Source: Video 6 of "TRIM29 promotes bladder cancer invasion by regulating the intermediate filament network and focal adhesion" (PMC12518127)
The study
The authors use human invasive bladder cancer cell lines, with TRIM29 present (wild type) or knocked out by CRISPR-Cas9, to test what TRIM29 does in cell migration, the keratin 14 filament network and focal adhesions, the sites where cells attach to the matrix.

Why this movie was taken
It is one of four movies (Videos 5-8) of focal adhesions in UM-UC5 and UM-UC14 cells, wild type or TRIM29 knockout. The caption gives only the number; from the order of the earlier videos this is probably UM-UC5 TRIM29 knockout, but line and genotype are not confirmed. Cells express mCherry-tagged paxillin (red), a focal adhesion protein. They were plated on collagen-coated glass in a culture insert, which was removed so that they could migrate into the open area. Single panel, confocal, 63x oil objective, about 3 min between frames, 81 frames; the printed clock runs from 0 to about 4 h. Scale bar 20 µm.

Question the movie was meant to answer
Where are the paxillin-marked sites in these cells, and how do they and the cells change over time?

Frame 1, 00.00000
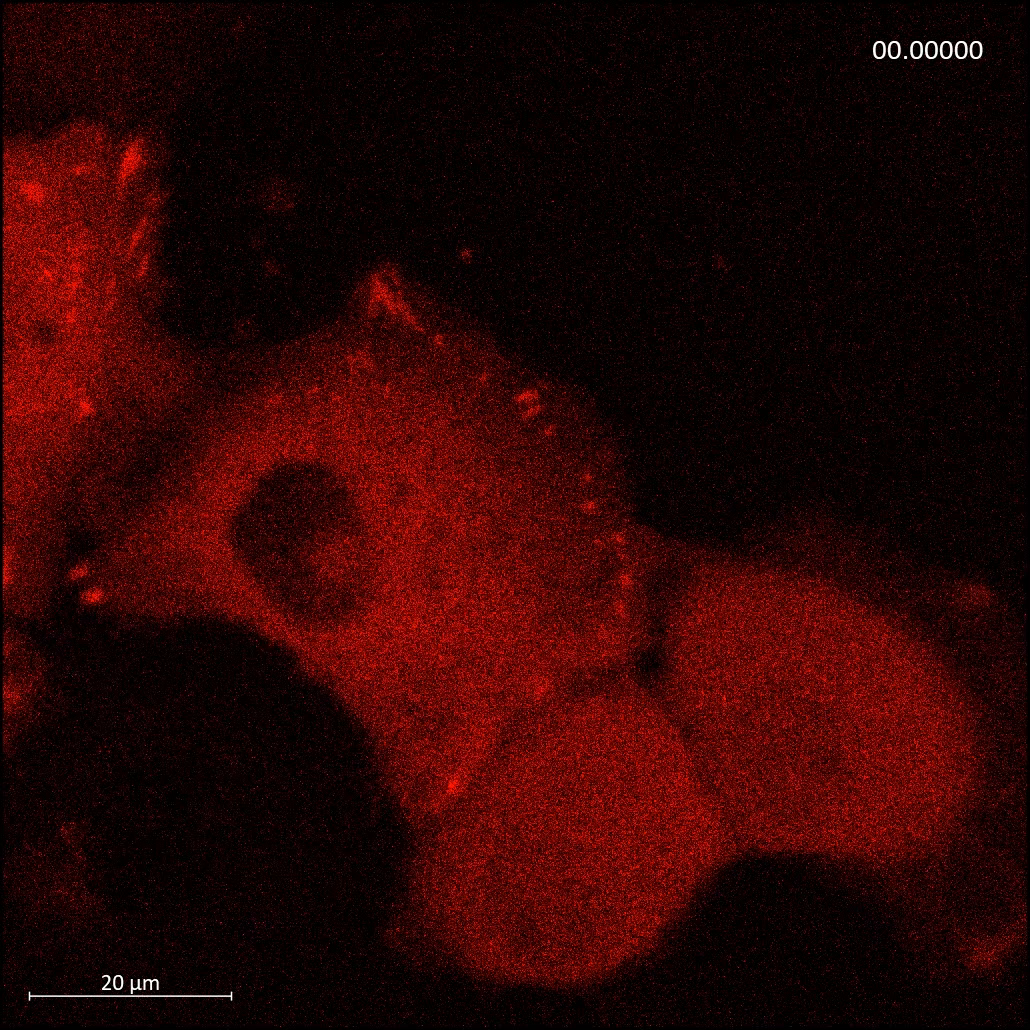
These bladder cancer cells grip collagen through focal adhesions, where integrins bind the matrix outside and paxillin helps link them to actin and signalling proteins inside. In migrating cells generally, small adhesions form behind an advancing edge; some dissolve within minutes, while others lengthen under actomyosin pull, and rear adhesions must let go for the body to follow. Paxillin exchanges between these sites and a soluble pool, so mCherry-paxillin shows both. The movie asks where these cells hold on and how long each hold lasts; TRIM29 is probably absent here, but one movie without its counterpart cannot show its effect.

At the start, the central cell is spread and anchored mainly at its periphery. Paxillin forms a row of roughly micrometre-sized spots just inside the margin facing the cell-free space, probably young or small adhesions, with a larger cluster at a pointed corner and two bright patches at the opposite, tapered end. Its cytoplasm holds much diffuse paxillin, and its nucleus largely excludes it. The neighbour at the left has longer, streak-like adhesions, suggesting more mature, tension-bearing contacts. Two smooth-contoured neighbours show almost only soluble paxillin; they may be weakly attached, or this optical plane may pass above their base. Dark regions among the cells could be gaps or non-expressing cells. Direction of movement cannot be judged yet.

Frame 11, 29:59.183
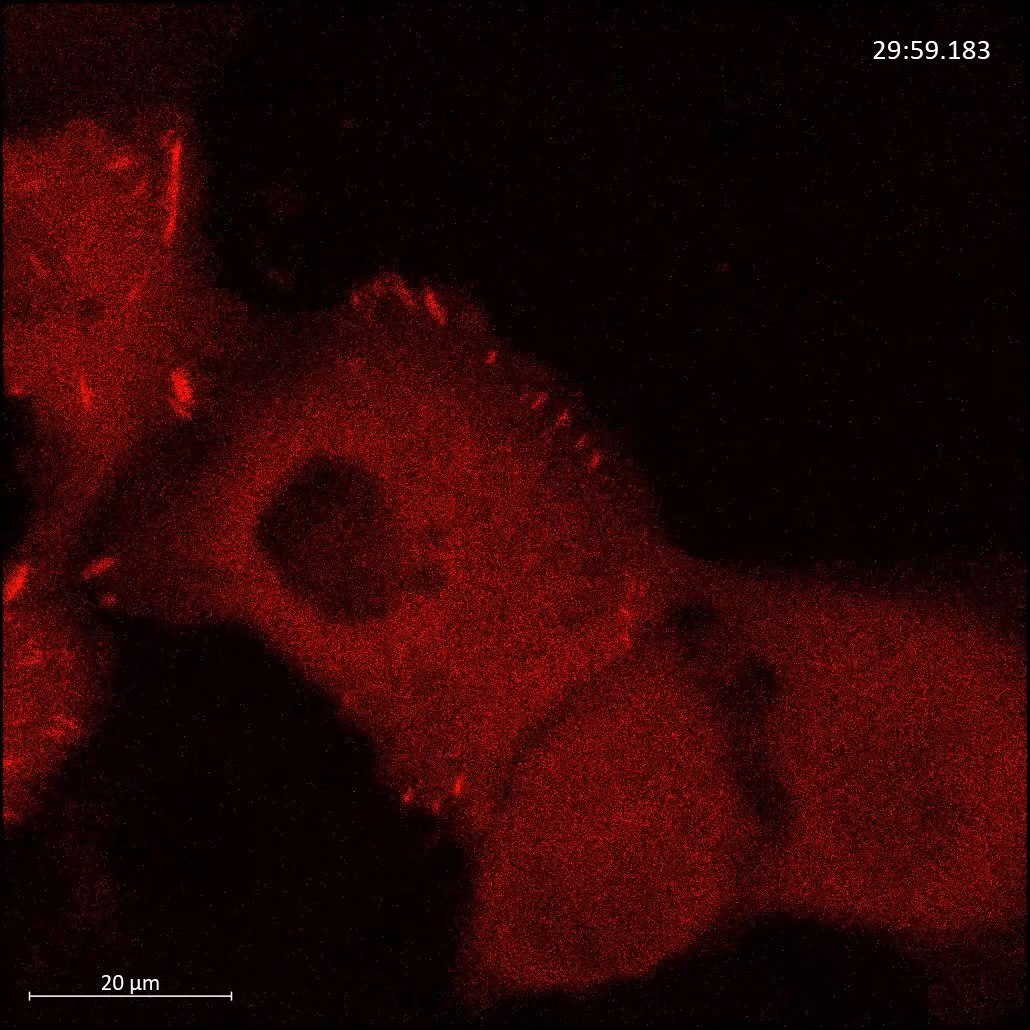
The central cell is remodelling its grip and shifting slowly toward the open space, as its nucleus moves about 3 µm and its free margin pushes out slightly. Along that margin, the scattered paxillin spots give way to a row of short, elongated adhesions pointing roughly outward, with a larger one beside the corner. This is consistent with new contacts aligning under actomyosin pull. Paxillin spots fade along the neighbouring border, while small adhesions gather at the cell's lower rear margin. The two tail patches move about 2 µm inward, perhaps by sliding or turnover at their ends.

The left neighbour advances its edge and consolidates adhesions into a streak nearly 10 µm long, probably tension-bearing; a bright patch also strengthens near its border with the central cell. The two smooth neighbours shift away, one spreading out of view as gaps open along their shared contact, so traction sites probably lie outside this plane; weak attachment alone is less likely. Soluble paxillin dims in every cell together, so this is probably an imaging change rather than a loss of the protein.

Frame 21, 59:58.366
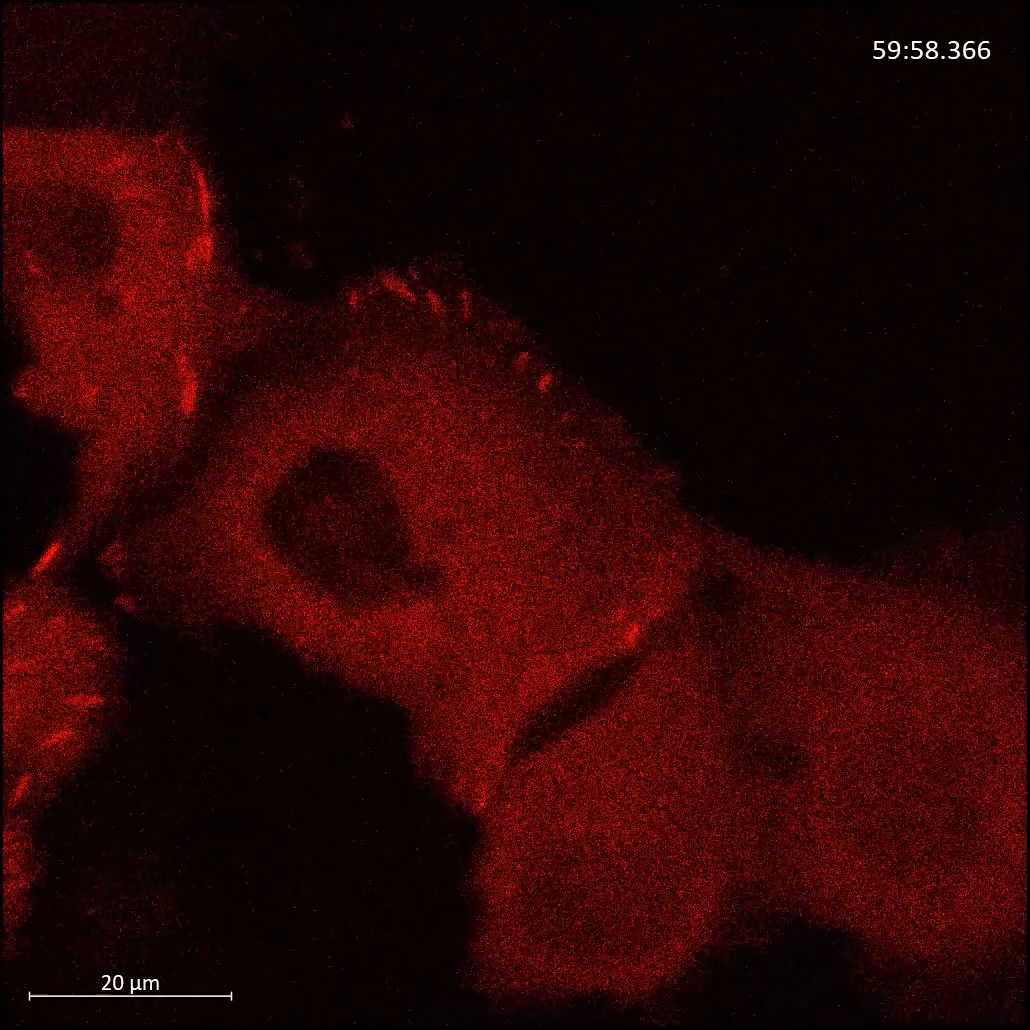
The central cell and its left neighbour are both moving toward the open space by renewing front adhesions and giving up rear ones. The central cell's free margin advances 1-3 µm, most near the smooth neighbours, although its nucleus moves less than 2 µm. Most of its former row of small adhesions is gone, with new ones nearer the edge, so these holds last tens of minutes at most. Its lower rear margin retracts by several micrometres as most paxillin spots there disappear; one remains at the narrowing point beside the lower smooth neighbour. The tail patches fade while creeping inward, consistent with release under contractile pull.

The left neighbour replaces its long front streak with adhesions about 3 µm ahead; its nucleus comes into view and its rear narrows to a tail ending in a thin streak that shifts forward, probably a sliding, tensioned adhesion.

A cleft opens between the central cell and the lower smooth neighbour, suggesting partial loss of cell–cell contact. Within the first 10 minutes a paxillin adhesion strengthens at its front end and then stays in place, so the central cell probably takes a firmer hold on the matrix where the contact parts. The gap between the smooth neighbours largely closed early, so their earlier separation was temporary.

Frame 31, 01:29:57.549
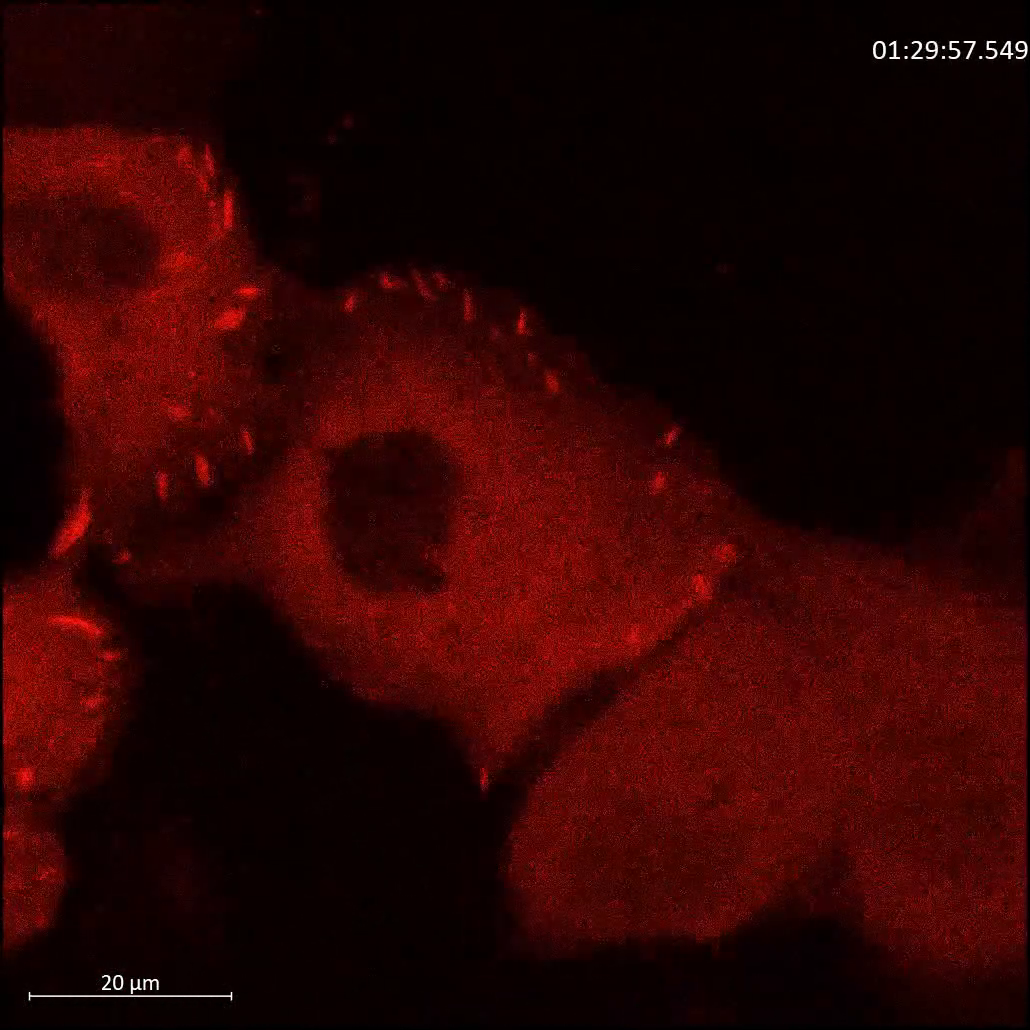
The central cell now shifts its protrusion from the upper free margin to the corner beside the smooth neighbours. Its upper margin has largely stalled: several paxillin spots stay almost in place for the half hour, so some holds outlast the first row, which had mostly gone within an hour. New adhesions appear toward the corner, the nucleus moves about 5 µm that way, and the lower rear draws into a point ending in a small, probably tensioned adhesion.

The left neighbour probably spreads toward the central cell's rear. Its side streak fades within about 15 minutes as a new row of short adhesions forms along that border; overlap of the cells makes ownership uncertain. Its tail streak stays intact while moving about 4 µm forward as the rear retracts, strengthening the case for sliding.

The cleft with the lower smooth neighbour narrows briefly, then opens into the rear gap, indicating further loss of cell–cell contact. A small hole at the corner opens and closes, probably as the cells' edges spread back together.

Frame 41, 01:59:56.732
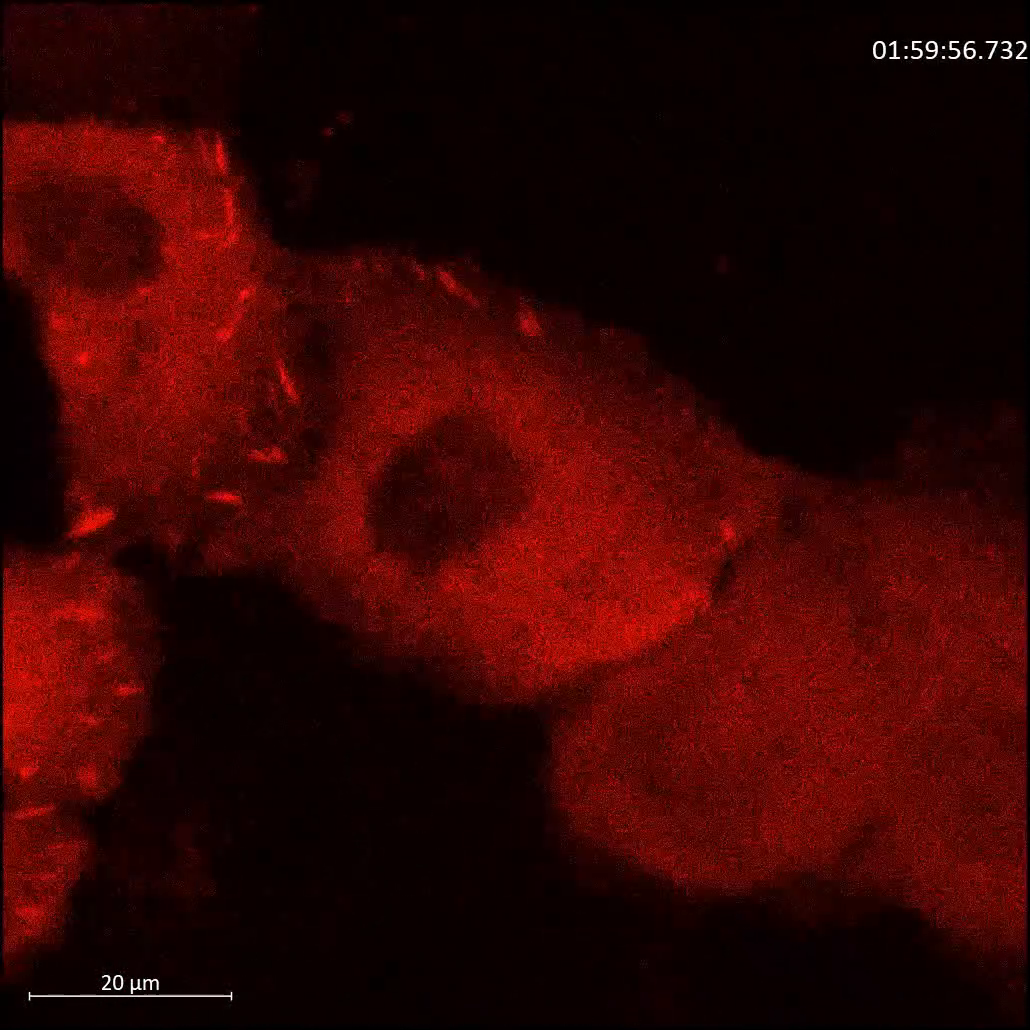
The central cell completes its rear release and carries its body toward the open space and the corner. The small adhesion at its rear point shrinks and is gone within about 15 minutes, and the point then collapses into a rounded margin roughly 8 µm further in, as expected when contraction outlasts the last hold. All cells look brighter, which is mostly an imaging change; the central cell's flank facing the lower smooth neighbour gains only slightly more, perhaps because cytoplasm from the collapsed point thickens it. The nucleus moves 5-6 µm, and the free margin advances again, most strongly toward the corner, where earlier spots disappear. One upper adhesion stays nearly fixed while the edge moves past it, and the adhesion on the border with the lower smooth neighbour, nearly fixed for about an hour, fades.

The left neighbour follows, replacing its short side adhesions with longer streaks several micrometres closer to the central cell; most of these and its tail streak now lie at a shallower angle, suggesting that its pull has turned.

The smooth neighbours also advance, and the cleft closes from its rear end, leaving a small gap near the persistent corner adhesion. The earlier loss of contact was therefore largely reversible, although close apposition does not prove rebuilt junctions.

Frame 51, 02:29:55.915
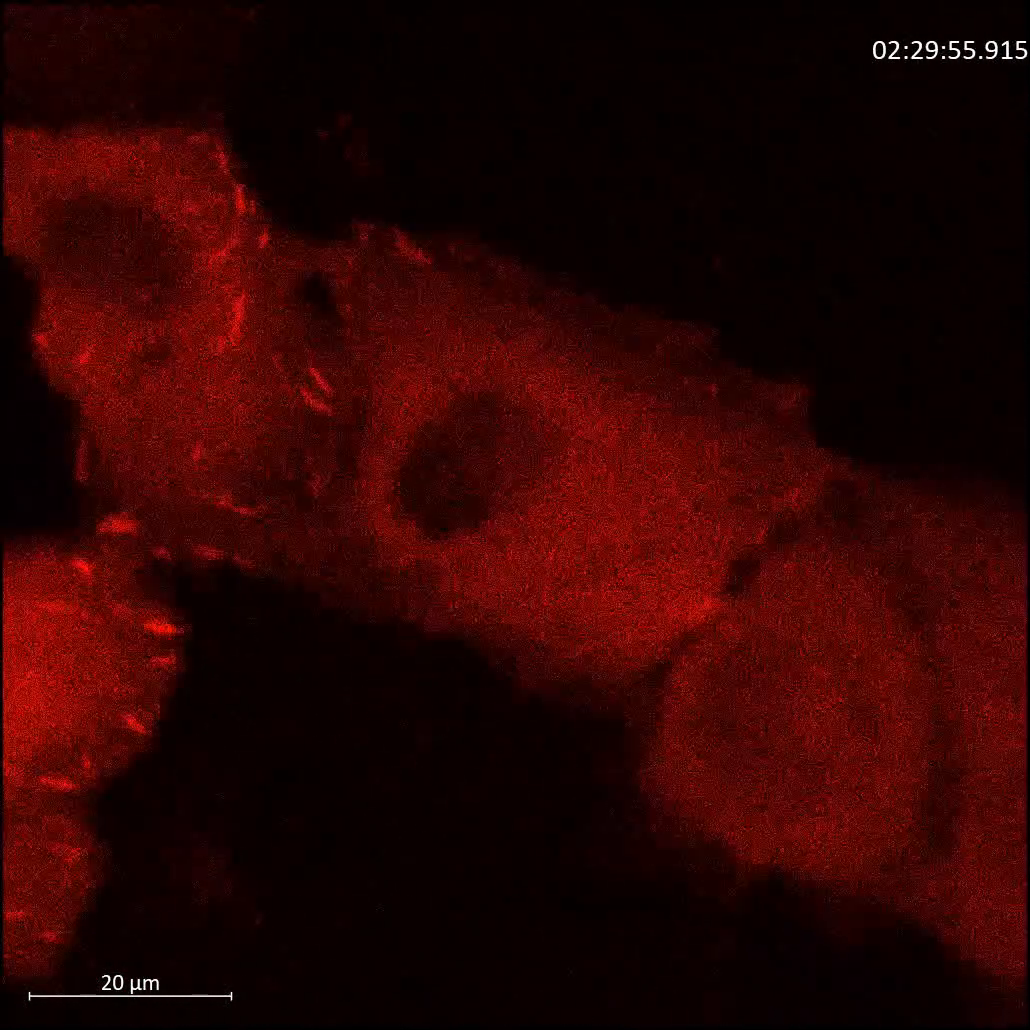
The central cell converts its rear release into forward spreading. Its free margin advances about 5 µm, most strongly near the corner, which now sticks out as a point. A new adhesion there forms within about 6 minutes and is gone by about 20, a short-lived hold typical of active protrusion. The older corner adhesion is succeeded by one several micrometres ahead, which also weakens, while a long-lived upper adhesion finally fades behind the moving edge. The nucleus follows by about 3 µm. Soluble paxillin dims in all the cells together, so this is probably an imaging change and says little about cell thickness.

The left neighbour's rear retracts as its tail streak slides about 2.5 µm forward. The cell behind it extends about 2 µm into the rear gap, with strong adhesions pointing toward its edge.

The two smooth neighbours pull apart. The farther one draws back its faint leading edge by several micrometres, while the lower one keeps retracting its rear margin, by nearly 10 µm, and narrows into an oval, probably by contraction. Clefts reopen along its borders, supporting the view that the earlier closure was not firm junction rebuilding.

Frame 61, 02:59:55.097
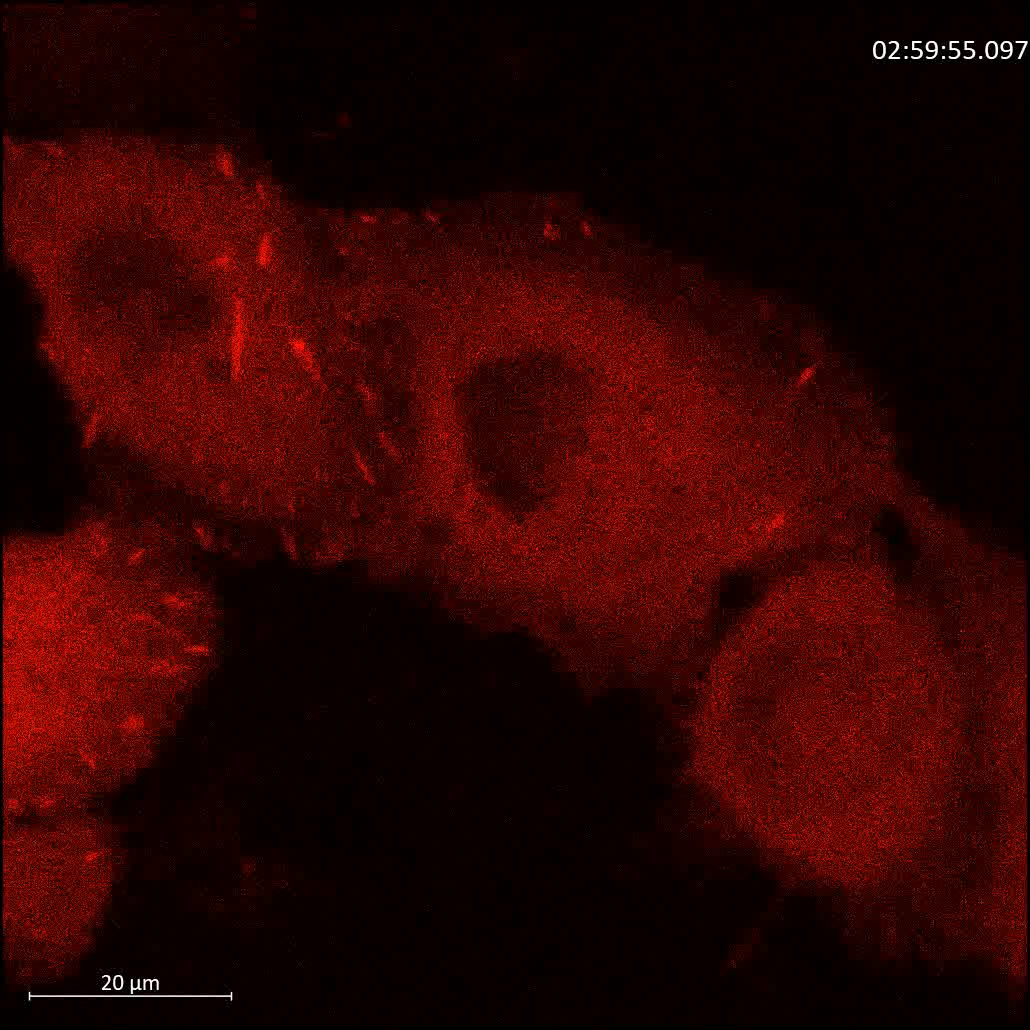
The central cell broadens its protrusion: its upper margin, the slower side lately, advances up to about 7 µm, and the corner about as far. A small paxillin-marked spike emerges from the upper margin, and an adhesion then holds almost still there while the edge fills out around it, probably lamellipodium spreading past a fresh anchor. At the corner, one adhesion holds still for about 15 minutes, then fades as a second, formed about 2 µm ahead, takes over the grip. The nucleus follows by about 7 µm. The border adhesion beside the lower smooth neighbour fades late, and another appears about 10 µm ahead.

The left neighbour lets go at its tail: the sliding streak there fades within about 12 minutes, leaving a shorter streak along the rear margin. Toward the central cell's rear it forms short adhesions, their shared gap closes, and an older streak straightens to more than 8 µm, suggesting sustained tension at the front.

The lower smooth neighbour rounds up as clefts widen along its borders, and a thin strand with a brighter tip trails from its underside margin, probably a retraction fibre still attached to the matrix. Contraction with partial detachment is likely; early mitotic rounding is possible, but chromosomes are unmarked.

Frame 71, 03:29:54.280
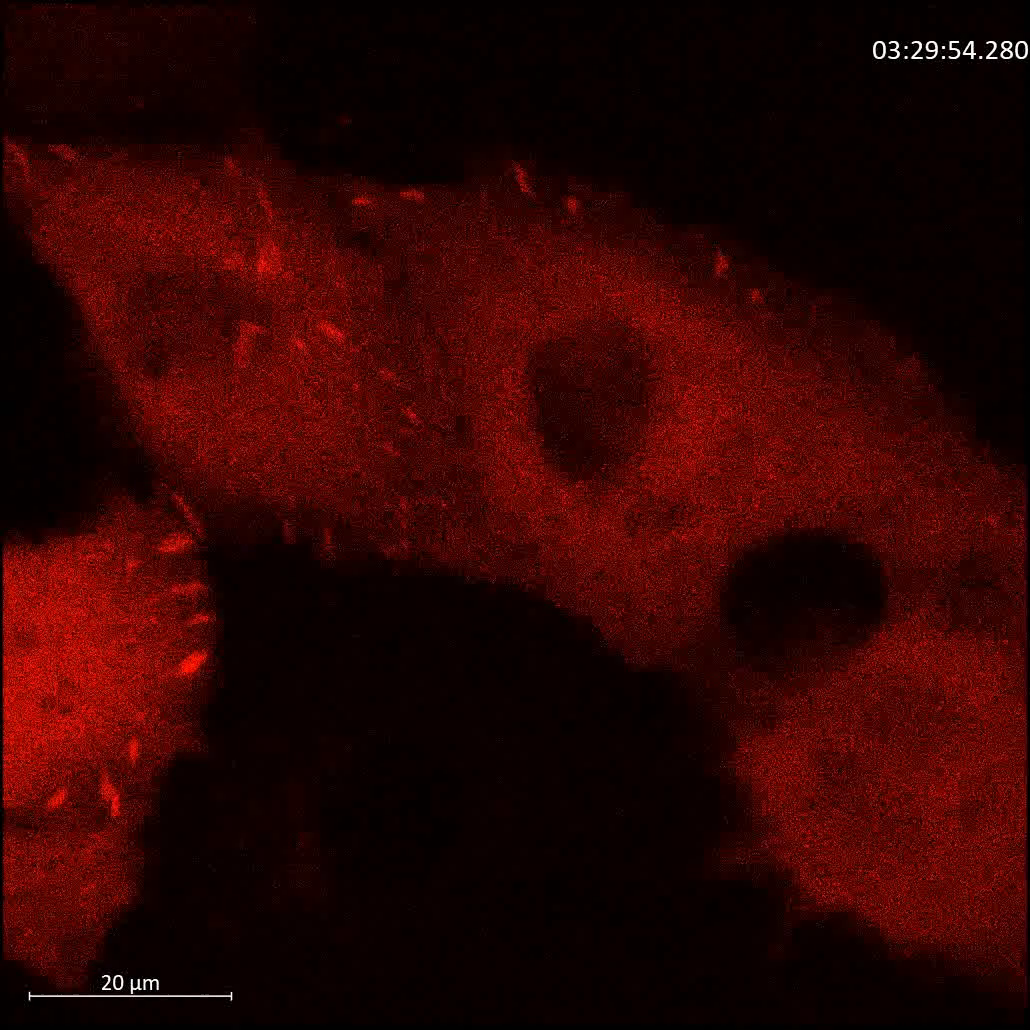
The central cell keeps migrating as the lower smooth neighbour re-flattens and shifts away, so their shared border tears further open. The central cell's nucleus advances about 7 µm and its corner side spreads about as far; the corner adhesion dissolves by about 25 minutes, replaced by new sites along the upper margin. The border adhesion fades over the first 15 minutes as the adjoining cleft widens. That cleft becomes a smooth, round opening about 16 µm wide, after a brief shrinkage. Actomyosin tension around the edge could explain its shape; a fluid-filled pocket is possible, but its start as a cleft favours a gap between cells. The smaller gap nearer the open space closes.

The neighbour's return to a flattened shape without dividing makes mitotic rounding unlikely.

The left neighbour's rear retracts about 6 µm after the short streak on its rear margin fades over about 20 minutes. Its long side streak had already halved, from nearly 9 to about 4 µm within the first 10 minutes, so tension there probably fell before the rear let go. The trailing cell strengthens the adhesions along its margin and spreads 2-3 µm further into the rear gap lower down, probably increasing traction.

